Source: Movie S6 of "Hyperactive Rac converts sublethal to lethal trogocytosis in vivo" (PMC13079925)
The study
The authors express constitutively active Rac (RacG12V) in border cells, a small group of somatic follicle cells in the fly egg chamber, and study how these cells interact with the much larger germline nurse cells, which are joined in a syncytium.

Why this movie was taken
It is a higher-magnification live view of border cells and nearby nurse cells; a control with UAS-LacZ was filmed separately. Genotype: slboGal4; UAS-RacG12V. Green is slbo4xPH-EGFP (border cell membranes), cyan is UMAT-Lyn-TdTomato (nurse cell membranes), magenta is Ubi-Histone-RFP (histone in nuclei, driven by a ubiquitin promoter). Single panel. Each frame is a maximum z projection, one every 6 min; the printed clock runs from 0 to 174 min. Scale bar 20 µm. Channels were separated by spectral unmixing, so brightness should not be compared between movies.

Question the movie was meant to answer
How do border cells expressing RacG12V behave next to the nurse cells, and what, if anything, changes in nurse cell membranes and nuclei over time?

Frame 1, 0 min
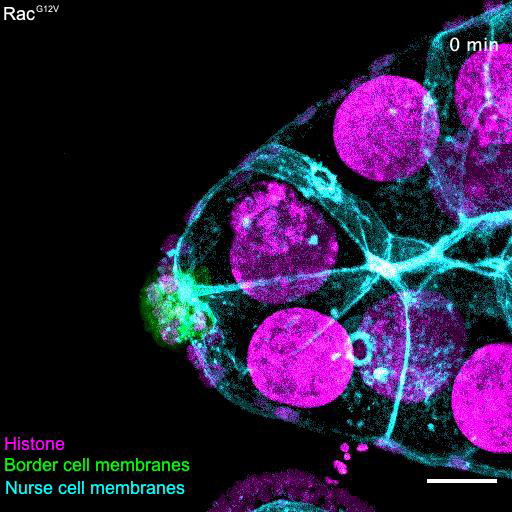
The front end of a developing fly egg chamber is held here with its border cells still at the anterior tip, against the foremost nurse cells. The nurse cells are polyploid germline sisters that share cytoplasm through ring canals and feed the oocyte, which lies outside this view; two membrane-rich rings are probably such canals. A thin follicular epithelium, seen as small flattened nuclei, encloses them. Normally, at stage 9, border cells leave this epithelium and squeeze between nurse cells toward the oocyte, using Rac-driven actin protrusions biased forward by guidance receptors. RacG12V cannot hydrolyse GTP efficiently, so Rac signals persistently and without that bias; too much or too little Rac activity blocks this migration (PMC9858088). The transgene should be somatic, mainly in border cells, although slbo-Gal4 also drives in some follicle cells near the oocyte by stage 10 (PMC9858088). Any nurse cell change would therefore have to come from somatic neighbours, not only from the border cells in view.

At 0 min the PH-EGFP-labelled cells form a compact group of small nuclei with only a faint, short lobe toward the nurse cells. Lyn-TdTomato is concentrated where nurse cell membranes meet the group, suggesting folded or tightly apposed membrane. Nurse cell boundaries are mostly continuous, and several nuclei are round and evenly filled with histone. The histone signal nearest the cluster is clumped on one side and dimmer on the other; this probably reflects two nuclei overlapping in the projection, although one could be abnormal.

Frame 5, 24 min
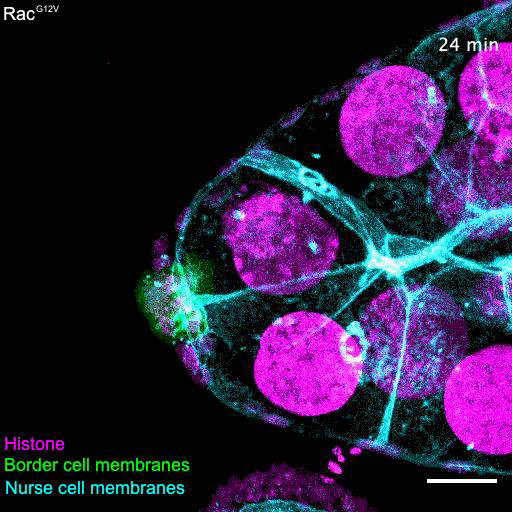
The RacG12V border cells stay at the anterior tip but push a broad, blunt lobe of PH-EGFP membrane against the nurse cell beside them. Faint at 0 min, it becomes more distinct by 6-12 min and persists at 24 min. Such a sheet-like bulge fits Rac driving branched actin (Arp2/3) without a guidance bias, so the cluster spreads against its neighbour without advancing. Nurse cell Lyn-TdTomato overlaps the cluster in bright strands and spots, either folded contact membrane or nurse cell membrane taken up by border cells; the projection cannot separate these.

The histone next to that contact keeps its double form, a clumped patch toward the tip over a dimmer, smoother area, and the combined outline looks more angular as the two shift relative to each other. Two nuclei at different depths explain this better than chromatin stress in one. Nearby sister nuclei remain largely round, nurse cell boundaries are continuous, and the ring canals keep their spacing, about 49 µm apart. No damage to the germline is visible yet.

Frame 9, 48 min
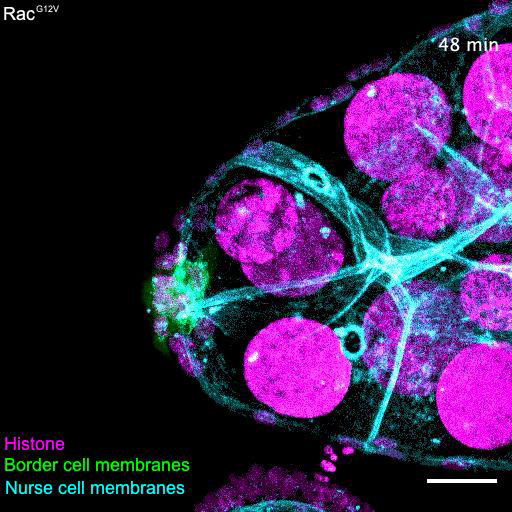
The RacG12V border cells still do not advance between the nurse cells, but their blunt lobe now appears to be filling with a cell body. At 24 min it was a diffuse PH-EGFP sheet without a nucleus; between 36 and 48 min a small, dim nucleus becomes visible inside it, ringed by brighter PH-EGFP and by Lyn-TdTomato strands and spots. A border cell is probably bulging bodily against the nurse cell, although a nucleus overlapping at another depth would look similar. The Lyn-TdTomato could be nurse cell membrane folded around that cell or, more speculatively, bitten off and taken up by it, as persistent Rac-driven actin could promote. No separate, enclosed fragment can be followed yet.

The two overlapping nuclei in front now resolve clearly, a clumped, patchy one toward the tip and a smoother, dimmer one. Other nuclei farther back also appear and enlarge from 30-36 min, which fits tissue moving into the imaged depth. The patchy nucleus may still be abnormal, but nurse cell boundaries remain continuous and the brightest sister nuclei stay round and evenly filled.

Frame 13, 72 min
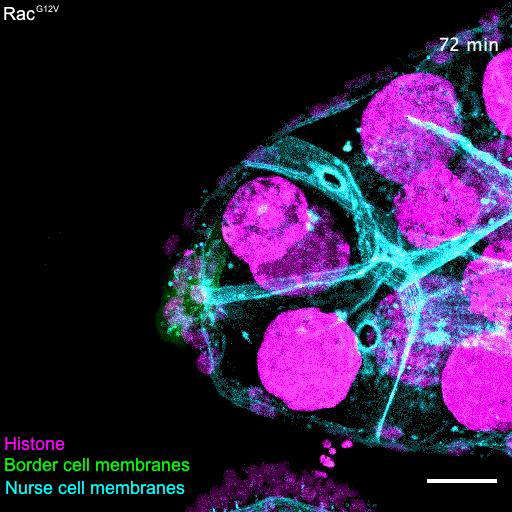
The front of the egg chamber is starting to shorten, before any nurse cell shows clear damage. Between 48 and 72 min the tip, with the border cells, moves about 4 µm rearward, and the two ring canals flanking the front nurse cells draw about 2 µm closer, to about 46 µm. Loss of germline volume could do this; a tilt of the chamber could also shorten these projected distances, and the rear end is out of view.

Nurse cell nuclei change only slightly. The large nucleus on the other side of the boundary from the contacted cell is smooth at 48-54 min and faintly scalloped by 66-72 min, at nearly constant area. Its irregularity stays within the range of nuclei in the study's LacZ control (Movie S5), so buckling of the envelope is not established. A nucleus farther back enlarges to 60-66 min, partly as it moves into depth, then becomes notched.

Lyn-TdTomato spots lie beside several nuclei, possibly internalised or shed membrane, while the main nurse cell boundaries persist. The PH-EGFP lobe of the border cells dims and thins, and its bright Lyn-TdTomato breaks into scattered dots, compatible with membrane uptake, though no engulfment is resolved and loss of focus could contribute.

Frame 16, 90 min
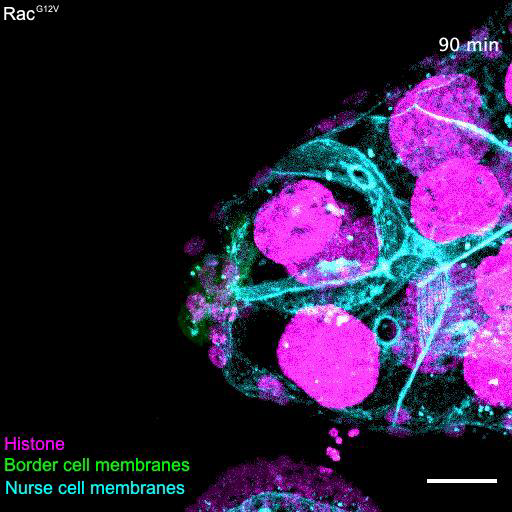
The front nurse cells are being crowded together as the chamber tip retreats. The tip moves about 7 µm rearward from 72 to 90 min, while the adjacent chamber does not follow, and the ring canal bordering the contacted cell comes about 4 µm closer to the membrane junction behind the front cells. Follicle nuclei beside the tip, flat earlier, are rounder, as expected if a shrinking germline relaxes the epithelium around it. Slippage or tilting may contribute, because the rear of the chamber is not seen.

In the two front cells, Lyn-TdTomato patches build up beside and over the nuclei from 84 min: a broad patch enlarges over the dimmer front nucleus, and spots and a hazy sheet gather between the neighbour's nucleus and their shared boundary. Folding or internalisation of plasma membrane could produce this, as could a tilted boundary entering the imaged depth. The shared boundary persists, so the cells have not visibly fused. The neighbour's nucleus becomes obliquely elongated, whereas the farther-back nucleus notched at 72 min is rounder again, so that notch was probably depth sampling.

The RacG12V border cells ride along without invading; their PH-EGFP lobe lies flat along the nurse cell margin, with Lyn-TdTomato strands still attached or overlapping.

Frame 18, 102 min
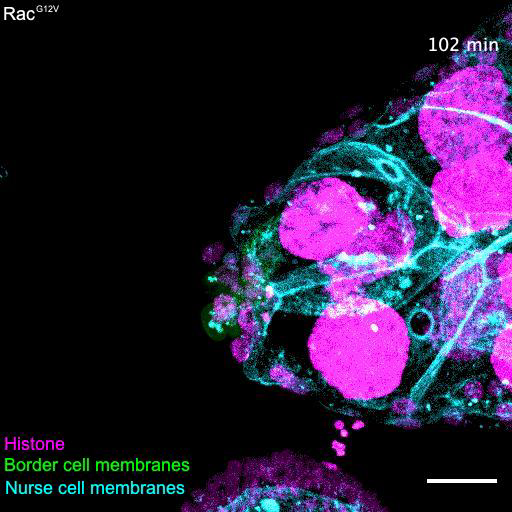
A third, deeper nurse cell is probably coming into view between the two front nurse cells. At 96 min a patch of histone appears beneath their shared boundary, and by 102 min it meets the neighbour's nucleus under a widening band of Lyn-TdTomato. Lyn-TdTomato lines cross the patch and the boundary is separating into two lines, as expected of nuclei and membranes stacked at different depths. Chromatin pushing through a ring canal or membrane breach could look similar in projection, but no break in the boundary is visible.

The neighbour's nucleus rounds up again, so its earlier elongation was reversible or a depth effect. Ring canals move about 8-9 µm rearward from 90 to 102 min, the tip about 7 µm, and the adjacent chamber not at all. Slippage of the whole chamber would carry tip and nurse cells equally; the nurse cells are instead drawing slightly away from the tip within their epithelium, probably by losing volume.

The RacG12V border cells remain at the tip. Bright Lyn-TdTomato clumps persist within the PH-EGFP outline of a rounded cell on their outer side, away from the nurse cell contact, which favours uptake of nurse cell membrane over contact folding alone. Such clumps are not specific to RacG12V, because LacZ control border cells also carry them (Movies S1 and S5).

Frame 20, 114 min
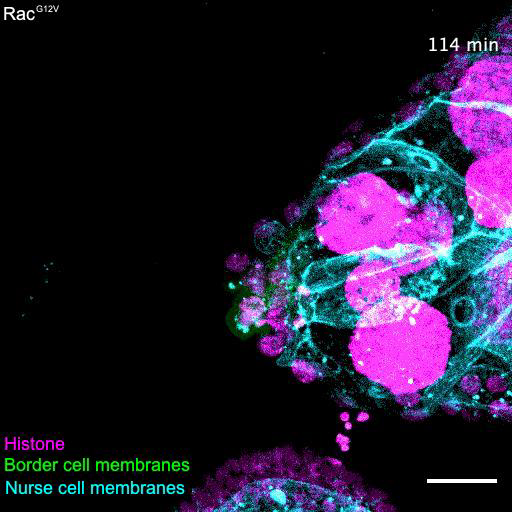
The histone patch between the front nurse cells is emerging as a nucleus of its own. It widens by 108 min and by 114 min has a rounded outline between two diverging Lyn-TdTomato lines, with membrane haze over part of it. A third nurse cell rising into the imaged depth fits this best. A nucleus forced through a ring canal or tear remains possible, because a sloping strip of histone still joins it to the dimmer front nucleus in projection, but no gap in the membranes is visible. The neighbour's nucleus overlaps the newcomer without clearly merging with it.

The nurse cells keep retreating faster than the tip. From 102 to 114 min the front nuclei move about 11 µm rearward and the upper ring canal about 9 µm, against about 7 µm for the tip with its RacG12V border cells, while the adjacent chamber does not follow. Whole-chamber slippage therefore does not suffice; the germline is shrinking or being pulled rearward. Small, rounded nuclei, probably follicle cells, gather at the tip as the nurse cells leave it. The border cells still do not invade, and keep their Lyn-TdTomato clumps.

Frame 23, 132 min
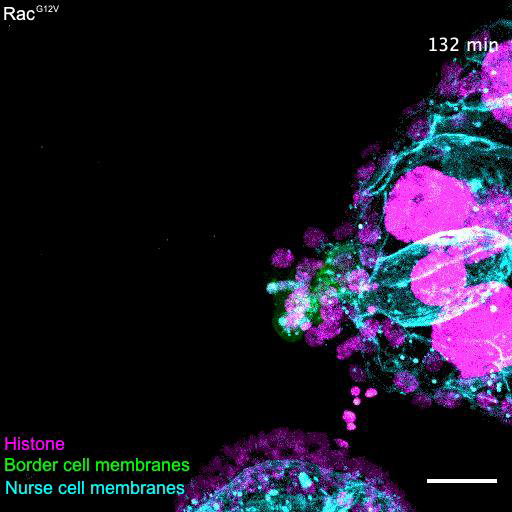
The front nurse cells are pulling back from the anterior tip faster than the RacG12V border cells can follow. They retreat roughly 20 µm, the border cells little more than 10 µm, and the gap fills with small, crowded nuclei, probably anterior follicle cells. The adjacent chamber does not retreat, so the nurse cells are probably shrinking or losing anchorage to the front epithelium, whatever slippage adds.

The emerging third nucleus is smooth and round by 132 min, inside a spindle-shaped compartment bounded by two continuous Lyn-TdTomato sheets. The strip above it narrows, and the neighbour's nucleus lies flat along the lower sheet. A separate nurse cell turning into view now explains it clearly better than passage through a breach, although earlier passage cannot be excluded.

The border cells hold more Lyn-TdTomato in brighter clumps, and an elongated piece rich in Lyn-TdTomato projects from their outer side by 132 min, with little distinct PH-EGFP. Growth away from the nurse cell contact favours uptake, but no engulfment event is seen.

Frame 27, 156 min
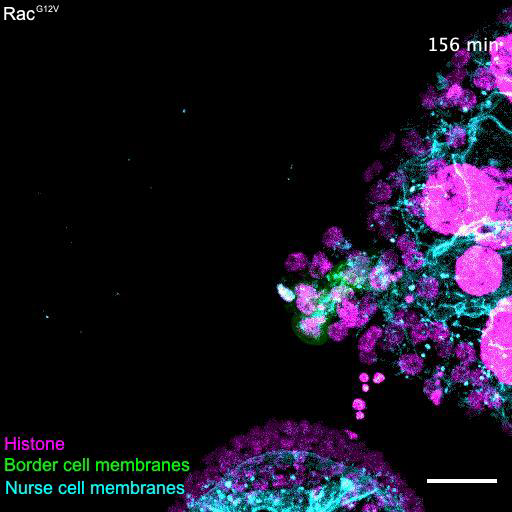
The front nurse cells are now losing the continuous membranes that enclosed them, as well as retreating. The two Lyn-TdTomato sheets around the spindle-shaped compartment hold until about 144 min; then its front end frays, and by 156 min the lower sheet is a network of strands and the upper one a shortened, thickened fold. Membrane rupture or fragmentation would produce this, possibly joining neighbouring cells, but folding of a shrinking cell or its exit from the imaged depth could also do so.

The round nucleus retreats roughly 12 µm, fastest after 150 min, and the large front nucleus about 7 µm, while the RacG12V border cells shift only about 4 µm. Small nuclei, probably follicle cells, now fill the vacated region. The round nucleus stays separate and smooth-edged but becomes slightly smaller, from compaction or a different optical section; no nuclear fusion is visible.

Lyn-TdTomato spreads through more of the border cell group. The projecting piece shortens into a bright, apparently separate body that also carries strong histone signal, which intact nurse cell membrane does not. It may therefore be a shed cell fragment containing chromatin, not membrane alone, although the two red reporters could be imperfectly separated where signal is this bright.

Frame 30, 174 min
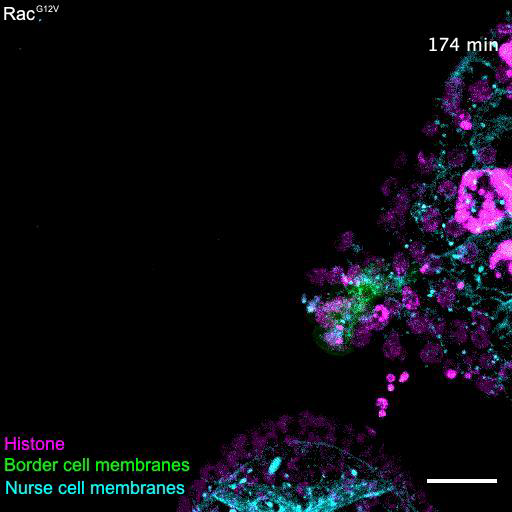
The front nurse cells now appear to be dying, with their chromatin collapsing. The large nucleus is almost solid with histone at 156 min, opens a small gap by 162 min, and by 174 min is a thick rim around clumps and Lyn-TdTomato dots. The round nucleus stays smooth until 162 min, then buds small histone bodies and becomes a crescent, though it is partly out of view. This favours chromatin condensing at the nuclear margin and fragmenting, as in dying cells. A nearby small nucleus also becomes a bright ring.

The remaining nurse cell membrane folds thin into strands and dots, supporting the breakdown proposed at 156 min. However, the adjacent chamber dims and changes in section too, so focus drift probably exaggerates these losses. No fusion is visible.

The RacG12V border cells never invade, and their shed body breaks into smaller, dimmer pieces. They move rearward about 7 µm with the epithelium and with loose nuclei between the chambers, which move about 6 µm, while the large front nucleus withdraws nearly 13 µm. The adjacent chamber does not move with them, so the nurse cells are still retracting actively or by shrinkage, with at most part of the motion shared by the whole chamber.

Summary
Border cells normally use guided Rac-driven protrusions to squeeze between nurse cells, germline sisters joined by ring canals. Here persistent RacG12V signalling, driven in slbo-expressing somatic cells, never produces invasion. From 6-48 min the border cells press a blunt PH-EGFP lobe, later probably a cell body, against the nearest nurse cell. The germline then shortens: by 108 min flanking ring canals are about 11% closer together and the tip is moving rearward, while the adjacent chamber stays put. From 90 min the nurse cells retreat faster than the tip, roughly 20 µm against 11 µm at 114-132 min, and small, probably follicular nuclei round up and fill the gap. Histone between the front nuclei at 96-114 min proves to be a separate round nucleus between intact membrane sheets. Those sheets fray after 144 min, and large nuclei collapse into rims and crescents by 174 min. Early changes in nuclear outline are slight or reversible, several of them depth effects.

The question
The movie answers this partly. RacG12V border cells stay at the tip, contact the nurse cells and accumulate Lyn-TdTomato (102 and 132 min), which fits nibbling, although no bite or enclosure is resolved. LacZ border cells (Movie S5) also hold such clumps, so uptake alone is not the Rac effect. In that control the cluster travels between nurse cells, whose boundaries stay continuous for 204 min without retreat from the tip. Its nuclei also brighten, roughen and shrink from about 168 min, so culture contributes to late nuclear change, but no rims or crescents form. Other RacG12V chambers (Movies S4 and S7) condense their nurse cell chromatin into blobs, and Movie S11 is reported to show shrinkage before condensation. Germline shrinkage followed by chromatin collapse is therefore well supported. Membrane breakdown is suggested; cell or nuclear fusion is not shown. Slippage and focus change cannot be fully excluded, because the rear of the chamber is out of view.

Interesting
1. The small surface nuclei, flat at 0 min, are rounder by 90 min and crowded by 132 min, then lie among nurse cell remnants. The epithelium may relax as the germline shrinks, or help clear it, as follicle cells enlarge and engulf the germline in starvation-induced death (PMC5712531). Change: confident; clearance: speculative. Test: label follicle membranes and acidic compartments, and deplete Draper in these cells.

2. A Lyn-TdTomato-rich piece projects from the border cells at 132 min, gains strong histone signal, separates and breaks up. Border cells may be fragmenting, or expelling ingested material that includes chromatin. Moderately sure of shedding; the histone could partly be imperfect separation of two red fluorophores. Test: faster, unprojected imaging with phagosome, lysosome and viability markers.

3. Shortening begins by about 60-72 min, long before chromatin collapses at 162-174 min, so loss of volume or ion balance may be an early step in death. Here membranes fray before collapse, but in Movie S4 chromatin condenses while boundaries still stand, so membrane breakdown is unlikely to be a required trigger. Movie S9 reports that posterior nuclei lose their permeability barrier first, so these front cells, despite border cell contact, may be late to die. Moderate confidence. Test: film the whole chamber with a membrane-impermeant dye, calcium sensor and caspase reporter, with ring canal mutants.

